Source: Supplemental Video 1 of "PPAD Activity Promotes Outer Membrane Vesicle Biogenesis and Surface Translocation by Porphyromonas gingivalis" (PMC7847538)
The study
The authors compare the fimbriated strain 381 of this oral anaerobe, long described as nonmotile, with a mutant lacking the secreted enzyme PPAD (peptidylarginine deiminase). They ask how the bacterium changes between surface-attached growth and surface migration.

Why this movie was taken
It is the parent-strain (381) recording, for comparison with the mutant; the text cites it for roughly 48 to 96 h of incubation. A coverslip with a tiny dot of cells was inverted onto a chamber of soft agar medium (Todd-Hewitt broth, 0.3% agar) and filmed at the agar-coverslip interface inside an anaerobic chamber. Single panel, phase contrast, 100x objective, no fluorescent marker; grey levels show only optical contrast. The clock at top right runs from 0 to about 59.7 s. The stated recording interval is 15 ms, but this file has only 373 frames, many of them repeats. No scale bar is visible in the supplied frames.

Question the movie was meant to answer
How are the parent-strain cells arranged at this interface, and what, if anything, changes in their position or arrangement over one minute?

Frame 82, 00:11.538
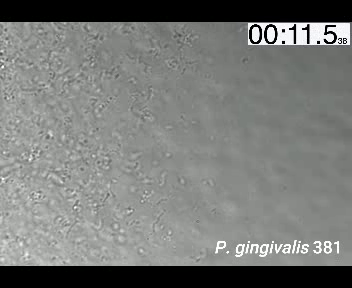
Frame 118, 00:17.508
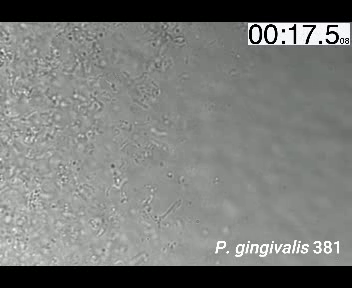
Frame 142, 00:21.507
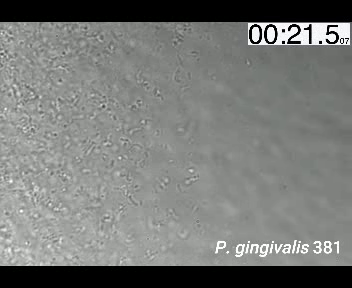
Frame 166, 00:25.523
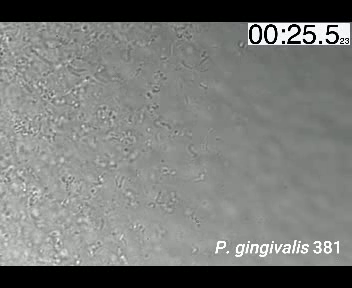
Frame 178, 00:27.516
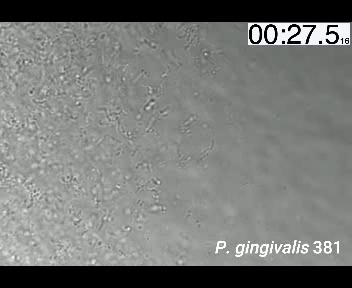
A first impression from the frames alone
The margin of a population long called nonmotile advances, then stops and steepens while the crowd behind does not thin. Seen: my notes put the margin about four rod lengths farther out by 41.5 s. Most of the gain falls between about 9 and 36 s, and material ahead rises nearly fourfold. The front then holds and sharpens, while retained clusters and far specks stay put. Known: growth cannot do this in a minute, and free diffusion should blur an edge rather than steepen it. Inference: loose cells are delivered outward and stopped at a limit. Film flow, a moving wet edge, supply from another depth, a focus change or active surface spreading are all open. An advance that starts and stops could be a pulsed stage of surface translocation.

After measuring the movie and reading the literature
Colony margin advances, but the clock is doubtful
In one recording the edge of this bacterial colony really creeps outward and then slows, but the on-screen seconds may be playback time, so the simplest reading is the slow colony spreading the authors already describe.

What cannot be settled comes first: there are no acquisition timestamps, no beads or killed cells and no focal series for this field. Cause and true duration are therefore inferred, from one movie with one advance.

The change itself is seen. The sparse margin of the P. gingivalis 381 colony moves outward in 9 of 9 measurement settings, by 18-36 px, and in all three heights, least in the lower third. Material ahead rises 2.9-fold. The edge slows: after 36 s its slope includes zero in 8 of 9 settings, and in the main setting none of 200 simulated steady advances looks as much like a plateau. Yet the plateau is clearly preferred in only 5 of 9 settings, one setting keeps moving, and the edge still gains 2-4 px late on. Steepening is weak, with overlapping intervals. The crowd does not thin at three unsaturated thresholds, and the denser part of the profile moves out too.

Drift does not explain it: 10 of 10 fixed objects stay put, three or more having arrived mid-movie. Steady crowd contrast argues against a focus change, but one far speck weakened early, and depth supply remains open.

The proposed reading needs the clock to be real, because it rests on growth being impossible in a minute. That is doubtful. Clock digits agree in 5 of 5 movies at the frames compared, as a playback counter would. Images 0.2 s of clock apart match little better than images 16 s apart, whereas the same test detects cells displaced by 2-3 px. Methods include a one-image-per-minute mode. Against this, displacement of 5 px or more would give the same result, a trace of memory shows in 14 of 19 pairs, the legend says 15 ms, and compression may have mixed the frame order. I put it at 60%.

On that reading the movie shows what the source text says of it: outward spreading and colony expansion at 48-96 h, with stills in Fig. 1 and Fig. S2 and a scheme in Fig. S5. The group's 2019 paper describes the same stage. Its bead and killing controls were not made on this margin event.

What I did not find reported is the slowing. Of four other movies opened, none is the same strain at the same stage, so repetition is not testable. A stepwise margin stays possible at about 10%. The practical result is a caution: no speed, flow or diffusion argument should use this clock before the original timestamps are checked.

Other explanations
1. Clock real; loose cells carried by, or diffusing within, a liquid film whose wet edge moves and halts (about 22%). For: loose cells exchange while attached objects stay; slowing and narrower edge. Against: no net outward displacement could be measured, as images are too far apart; no interface signal or beads.
2. Clock real; active pulse of surface translocation (about 5%). For: this strain is reported to move. Against: 0 cells could be followed, no killed-cell control here, one episode.
3. Focus change or supply from another depth (about 9%). For: many out-of-focus blobs; early fall in contrast of one far speck. Against: crowd contrast and grey level steady; Perfect Focus on the microscope. Not excluded without a focal series.
4. Stage drift (about 2%). Against: 10 of 10 fixed objects stay. Drift does occur in Video 2.
5. Compression or threshold artefact (about 2%) for the advance: 9 of 9 settings agree and far band is flat. It stays possible for the steepening.

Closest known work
PMC7847538 (source, passages opened): same movie, same outward spreading; does not measure the edge.
PMC6775972 (nearest other paper; passages and 12,000 characters opened): same strain and chamber, outward spreading at 50-85 h; immobile fluorospheres; metronidazole abolished hydration and dispersal; speeds ~0.15-2 µm/s for single cells. No edge trace or stop in what I read. Left as new: only the slowing of the margin in this one clip.
Not opened (search abstracts only): PMC9505793 (cortisol and strain W50 translocation), PMC4613199 and PMC6491038 (film flow and thin-film spreading), PMC12568390 (hydraulic sliding of Mycobacterium smegmatis).

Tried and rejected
Raw-contrast edge: noisy at low levels, replaced by static-texture removal. Displacement correlation for direction of transport: no usable peak except near zero. Video 2 drift in a check: disagrees with a check and with the frames, discarded. Specks at the image border: rejected. Extra image as a simple blend of neighbours: residual sd 10.2-11.5 of 14.5-15.4 in 13 of 13, so mostly distinct. First decorrelation test (±4 px) was too narrow and had no proper control; redone with ±10 px, a null and synthetic controls, which lowered my confidence about the clock from 70% to 60%.

